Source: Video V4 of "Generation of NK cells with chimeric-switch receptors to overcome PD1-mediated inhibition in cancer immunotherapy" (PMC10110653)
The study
The authors give human natural killer (NK) cells chimeric switch receptors, which join the outside part of PD1 to an activating signalling domain, and test how the cells respond to tumour cells with or without the PD1 ligand PD-L1.

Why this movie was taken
It belongs to the 3D co-culture tests. 786-O human renal carcinoma cells expressing tdTomato (red; red intensity is the readout for live target cells) formed a spheroid over 72 h in a low-attachment well; NK-92 cells were then added (3 × 10^3 per 3 × 10^4 tumour cells seeded). The file has no individual caption. From file order, the NK-92 cells probably carry PD1 fused to the DAP12 signalling domain, and the target is probably PD-L1-positive wild-type 786-O; both are unsure. Single panel, IncuCyte transmitted light plus red; NK cells have no colour here. Clock runs from 0 to 2 days; the paper states imaging every 4 h, but the file has 20 frames. Scale bar 1 mm; field 4.34 × 3.25 mm.

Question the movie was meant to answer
Do the spheroid, its red signal and the surrounding cells change over two days of co-culture, and if so when and where?

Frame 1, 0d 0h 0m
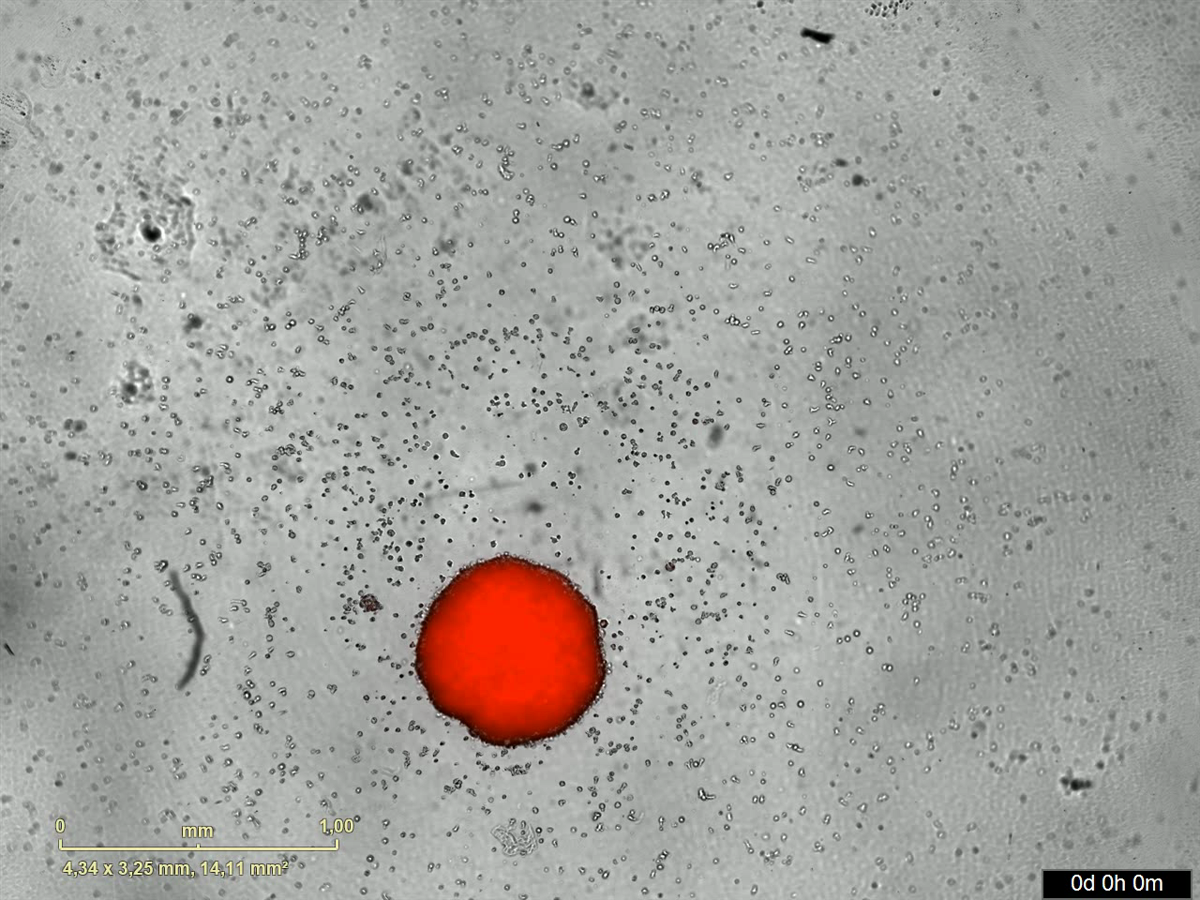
The 786-O renal carcinoma cells have packed into one compact, cohesive spheroid about 0.7 mm across, and the NK-92 cells have only just been added. tdTomato fills the spheroid almost evenly to a smooth edge, so most tumour cells appear to have kept their membranes intact and held on to the cytosolic protein. The signal looks near saturation, though, and could hide early losses or a dying core, which is common in spheroids this large.

Hundreds of small, round, unlabelled cells, presumably mostly NK-92, lie scattered and mostly single across the well. Some small cells dot the spheroid rim, but they could be NK cells or loosely attached tumour cells. A small clump beside the spheroid carries faint tdTomato, probably tumour cells or debris that never joined it.

NK cells kill by contact: they crawl, form a synapse and release perforin and granzymes. PD-L1 normally engages PD1 to restrain them. If these cells carry PD1-DAP12, as file order suggests, the same ligand should instead recruit Syk/ZAP70 through DAP12's ITAM and drive killing. The test is whether about one effector per ten seeded targets can gather on a dense mass and erode it. No attack is evident yet.

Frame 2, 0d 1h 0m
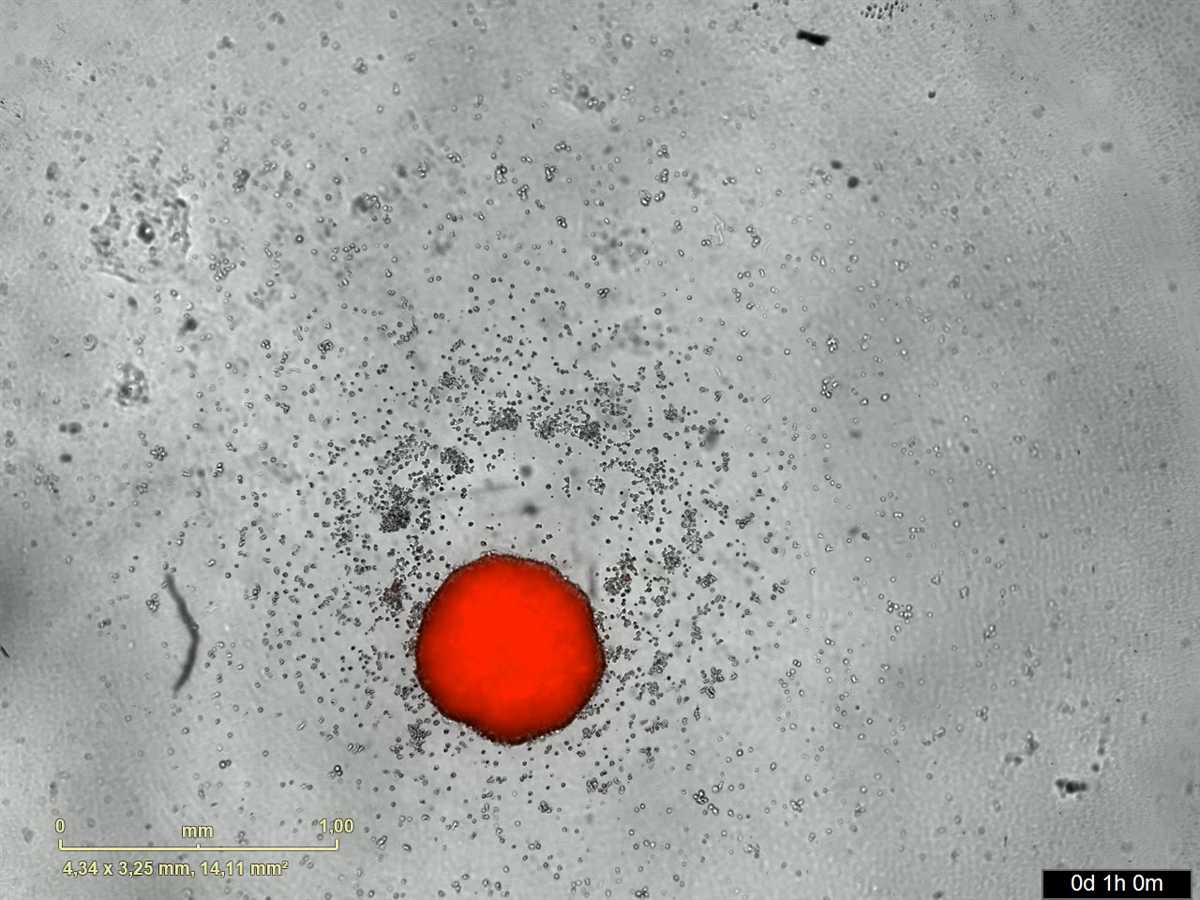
The NK-92 cells are gathering toward the bottom of the well and clumping, but they have not yet massed on the tumour. Within an hour the outer field has thinned, and many once-single cells form dense clusters in a broken ring around the spheroid and a bare patch beside it. The ring is not centred on the spheroid, and two small clumps with faint tdTomato have drifted inward from opposite sides. Both observations favour passive settling and sliding down a curved, non-adhesive floor over chemotaxis, although crawling NK cells could cover similar distances in an hour. Cell-cell adhesion probably then holds the clusters together, since NK-92 cells normally grow in clumps.

Some cells touch the rim, and others surround the faint tdTomato clumps, so first contacts are possible, but synapses cannot be resolved. The spheroid keeps its size and its tdTomato, so no killing is visible, which fits so few effectors having reached it.

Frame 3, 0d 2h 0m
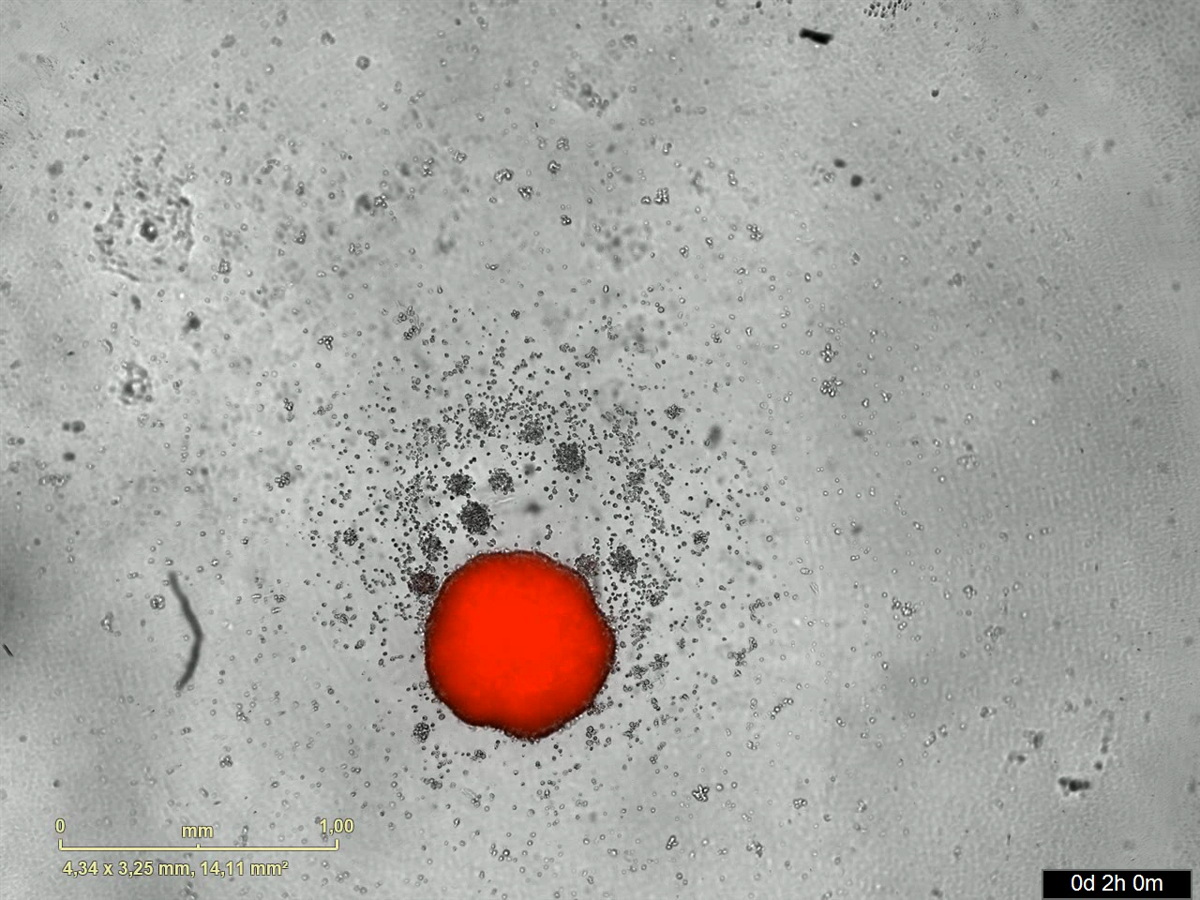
The NK-92 cells are tightening their loose clusters into compact, rounded balls, which supports cell-cell adhesion: cohesive cells round up as they maximise contact, whereas simply settled cells would stay in a loose heap. Several balls have moved into the formerly bare patch. If the densest cluster is the same one seen an hour ago, it travelled nearly 0.3 mm, which is fast for a clump crawling on a non-adhesive floor. The spheroid also shifted by a few tens of micrometres, so sliding or gentle fluid flow still explains the gathering better than chemotaxis.

Two clumps carrying faint tdTomato now lie against or very near the upper flanks of the spheroid. They are probably mixtures of NK cells and stray tumour cells or debris, and may offer early contact sites. The spheroid's outline is slightly more notched and its unlabelled rim a little darker in places, but tilting or rolling could cause both. Its size and tdTomato are essentially unchanged, so no killing is evident, and most visible effectors remain off the tumour.

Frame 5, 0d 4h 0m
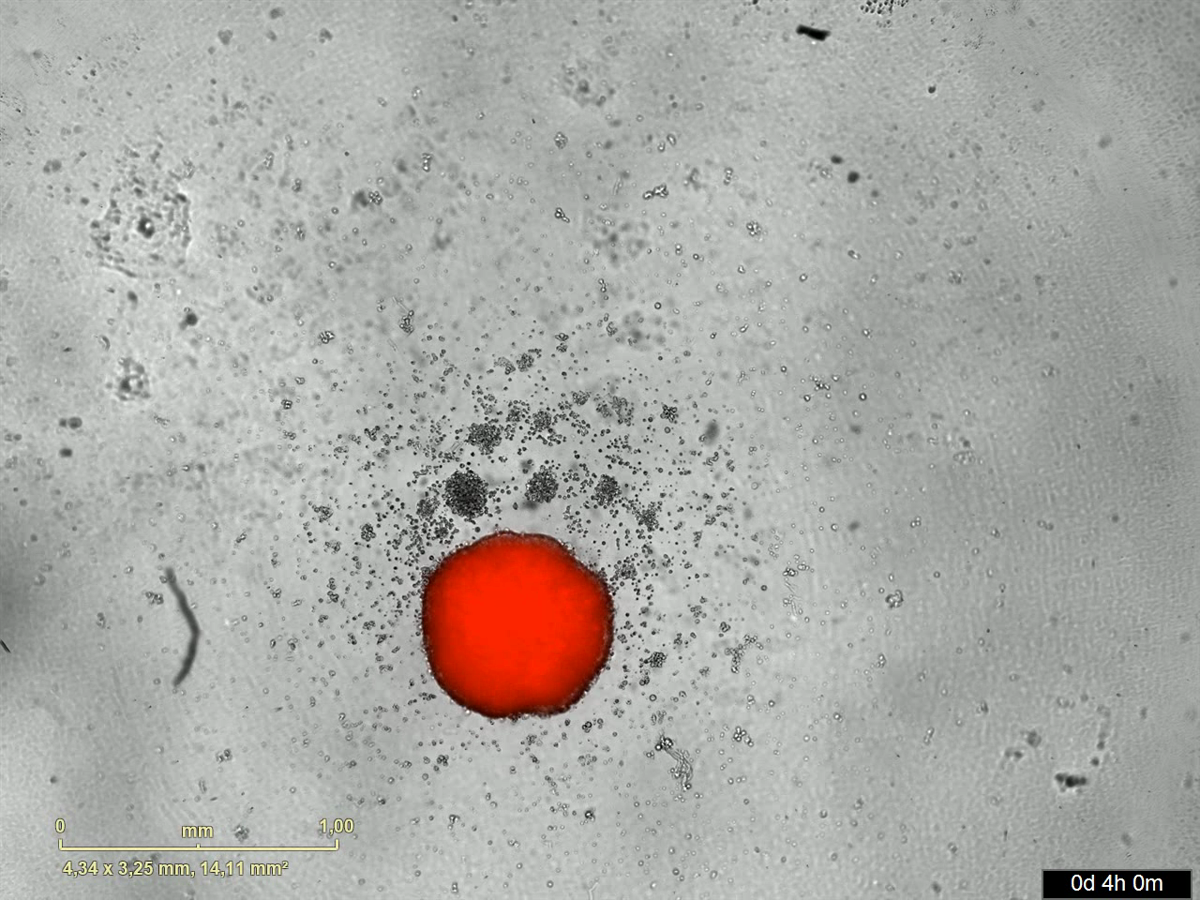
The NK-92 clusters are now fusing, which strengthens the case for cell-cell adhesion. Near the spheroid, what look like two neighbouring balls joined into a lobed mass by 3 h and had rounded into a single ball about 0.15 mm across by 4 h. That is how a cohesive aggregate behaves when its cells rearrange to maximise contact. In NK-92 cells, adhesion molecules such as LFA-1 probably contribute.

The largest ball still sits clear of the tumour, so self-adhesion is probably keeping many effectors off their targets. The two clumps with faint tdTomato are no longer recognisable at the spheroid's flanks. They may have joined it, slipped beneath it or drifted into other clusters, and the frames cannot say which.

Small round cells stud parts of the spheroid's dark rim, so some NK cells may be in contact. Yet its diameter and tdTomato hold steady, and its further small drift is probably passive. Killing may have begun at single cells, but no loss of tumour mass is visible.

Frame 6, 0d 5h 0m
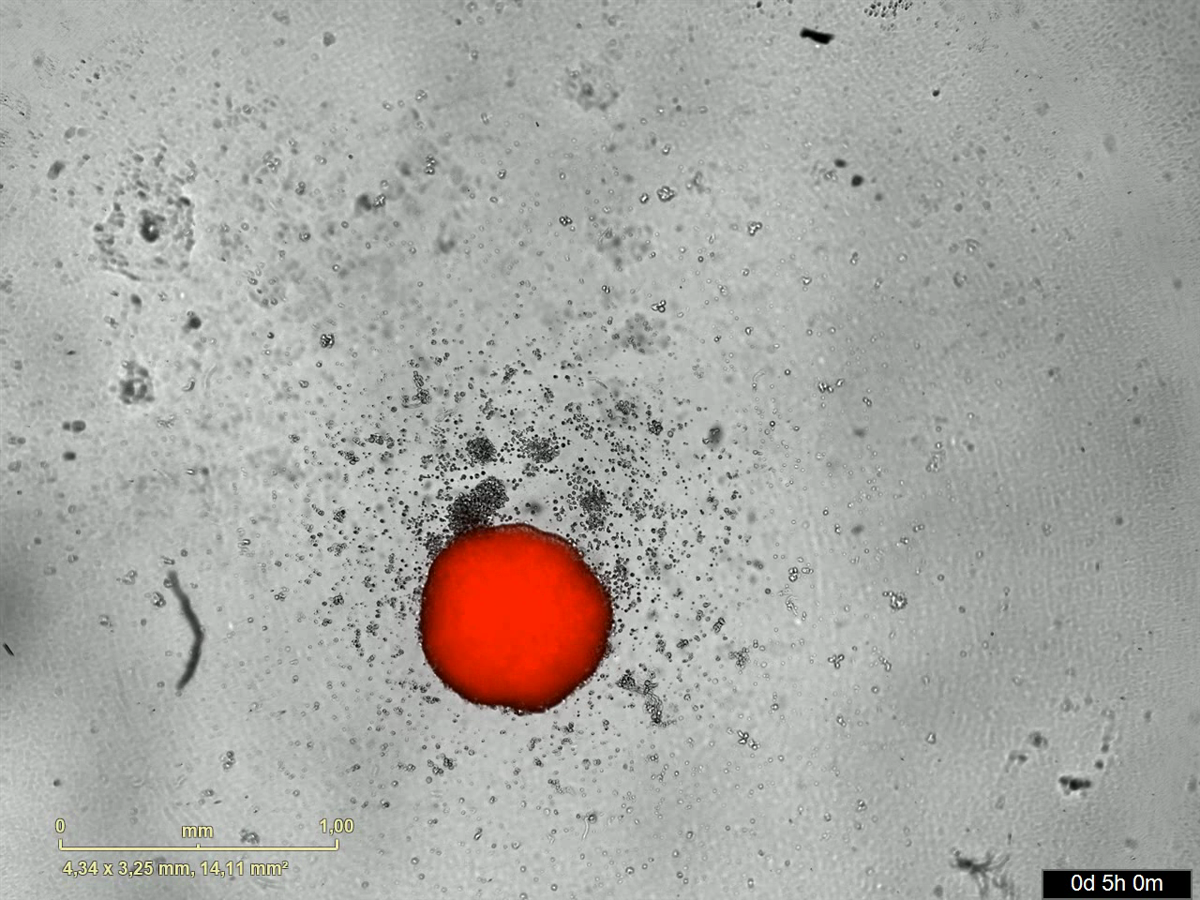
The NK-92 cells have made their first bulk contact with the tumour. The largest ball appears to have joined its nearest neighbour, which is missing from its former place, forming a two-lobed mass whose lower lobe now abuts or overlaps the spheroid's upper flank. A smaller cluster also meets the rim beside it. In this flat view, contact could still mean lying above or below the edge.

The approach looks largely passive. Other clusters moved inward by up to about 0.1 mm, a stringy clump on the opposite side moved about 0.2 mm toward the tumour, and the spheroid itself shifted toward the NK mass. The lobes have not yet rounded up, so the merger is probably recent.

If these cells carry PD1-DAP12, PD-L1 at this contact could now begin triggering them. Yet tdTomato and spheroid size hold steady, with no bite at the contact. The outline's small changes could come from rotation.

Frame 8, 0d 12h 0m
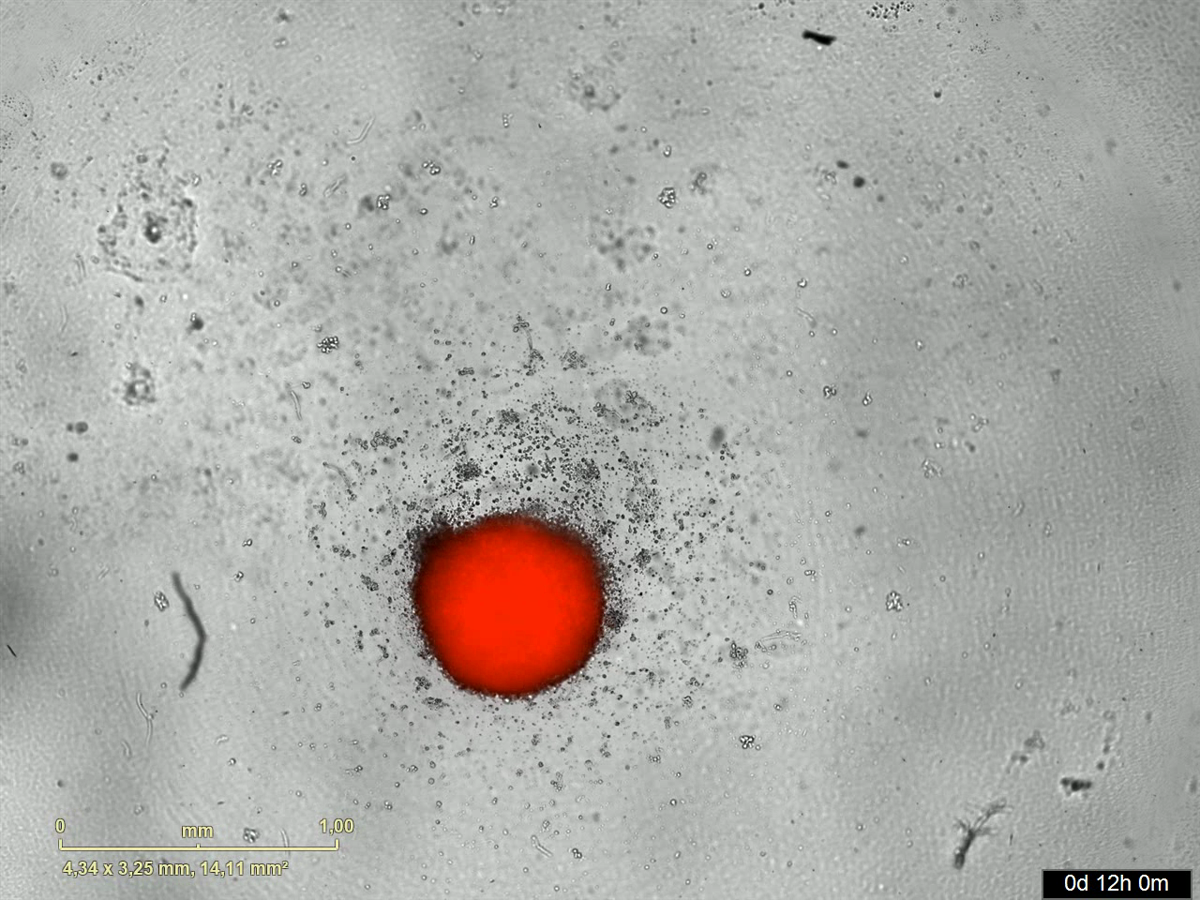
The NK-92 cells have moved from touching the tumour to holding onto it. Within an hour of first contact, the two-lobed mass lost its rounded shape and flattened into a dark cap on the spheroid's upper flank, where it remains at 12 h. Such spreading suggests that adhesion to tumour cells, perhaps LFA-1 binding ICAM-1, now competes with NK self-adhesion. Clustering therefore did not simply keep effectors off their targets, as I suggested at 4 h; it also delivered many together.

By 12 h the spheroid's once smooth edge is rough and granular around much of its circumference, and finer particles lie nearby. Attached NK cells, loosening tumour cells and dying-cell fragments could all contribute, with slight defocus adding blur. tdTomato is dimmer beneath the cap and along parts of the rim, but overlying cells could block its light. The spheroid's diameter and bright interior are nearly unchanged, so this fits early surface attack without proving it; any killing has yet to cost much tumour mass.

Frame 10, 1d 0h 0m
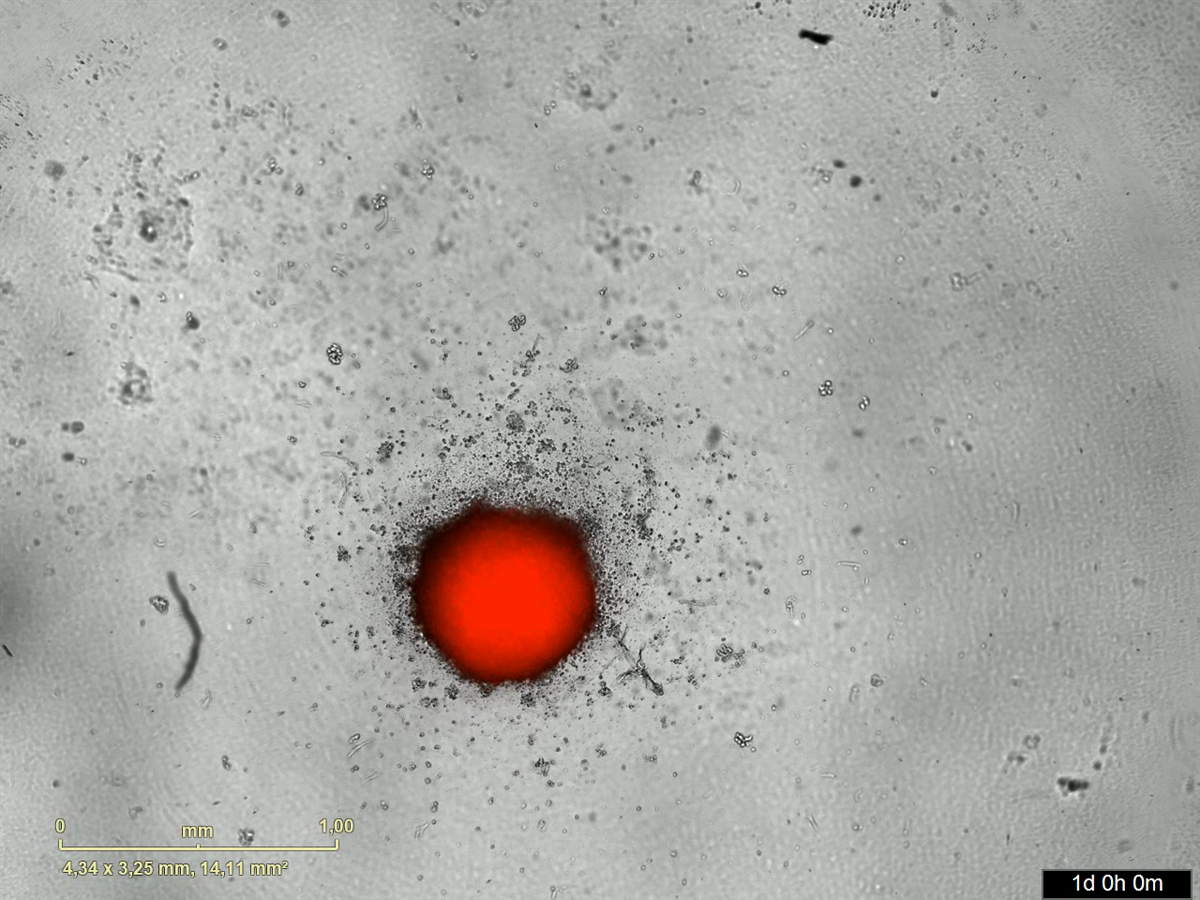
The tumour now loses visible tdTomato faster than at any earlier time, and most of the loss is on the side where NK-92 cells first attached. Displayed tdTomato falls by about 18% between 12 and 24 h, and the bright zone narrows from about 0.61 to 0.55 mm. The discrete cap has given way to a dark band across much of the spheroid's upper half, while the opposite side loses much less. By 24 h a dense halo of cells and sub-cellular-sized particles surrounds the upper and side flanks, thicker than at 18 h. The fine particles probably include apoptotic bodies and membrane fragments, from tumour cells and perhaps from dying NK cells.

Perforin-mediated killing would leak cytosolic tdTomato from the outer layers first, matching this pattern. Attached cells could also block light. Compaction probably contributes too: the tdTomato-bearing outline shrinks about 4%, and two companion co-cultures with much thinner dim rims lose 8-12% over the same hours. Compaction alone explains neither the halo nor the one-sided band. The interior still looks saturated, so loss starting at the surface fits best.

A branched inert fibre drifted about 1 mm to the spheroid's side, strengthening the case that passive transport gathers material here.

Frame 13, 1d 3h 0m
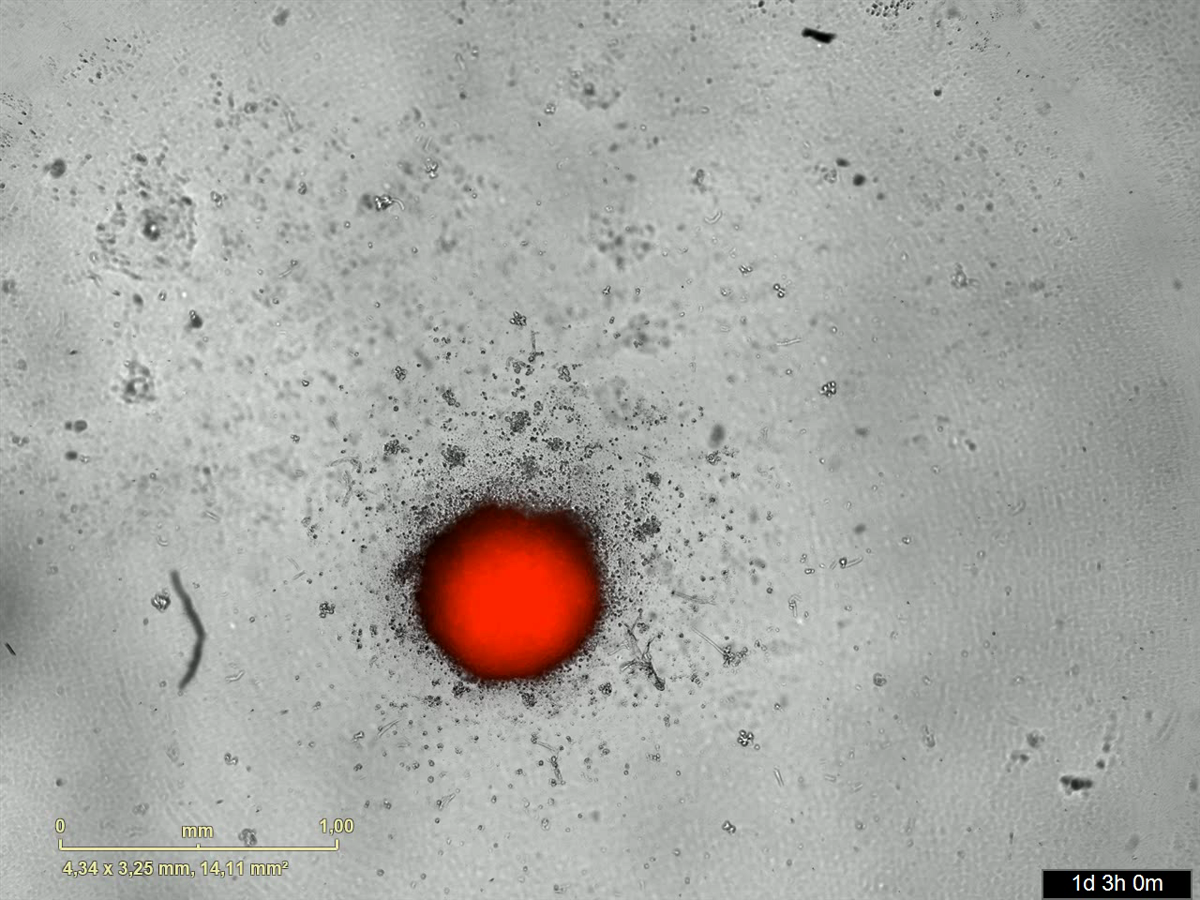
The tumour's outer shell is still being lost or covered, at a slightly slower pace: displayed tdTomato falls another 3-4% in three hours, mostly along the upper edge and side flank, while the opposite edge hardly changes. The upper edge, nearly flat at 24 h, begins to dip from 25 h and carries a small notch by 27 h, only about 25 µm deep, roughly one or two cells. Patchy killing, with perforin and granzymes destroying neighbouring tumour cells until they detach, could make such a notch. A dark NK-92 clump lying over the edge, or a slight roll of the spheroid, could look the same.

The tdTomato-bearing outline holds at about 0.65 mm and the interior stays bright, so the loss remains superficial as far as a saturated core can show.

In the halo, scattered cells have gathered into small compact clusters. Most show no obvious tdTomato, so they are probably mainly NK-92 cells, still adhesive and perhaps multiplying. One clump against the side rim, near where the first cap attached, has a faint tdTomato tint. It may hold NK cells together with loosened tumour cells, although light scattered from the bright core could add to the tint.

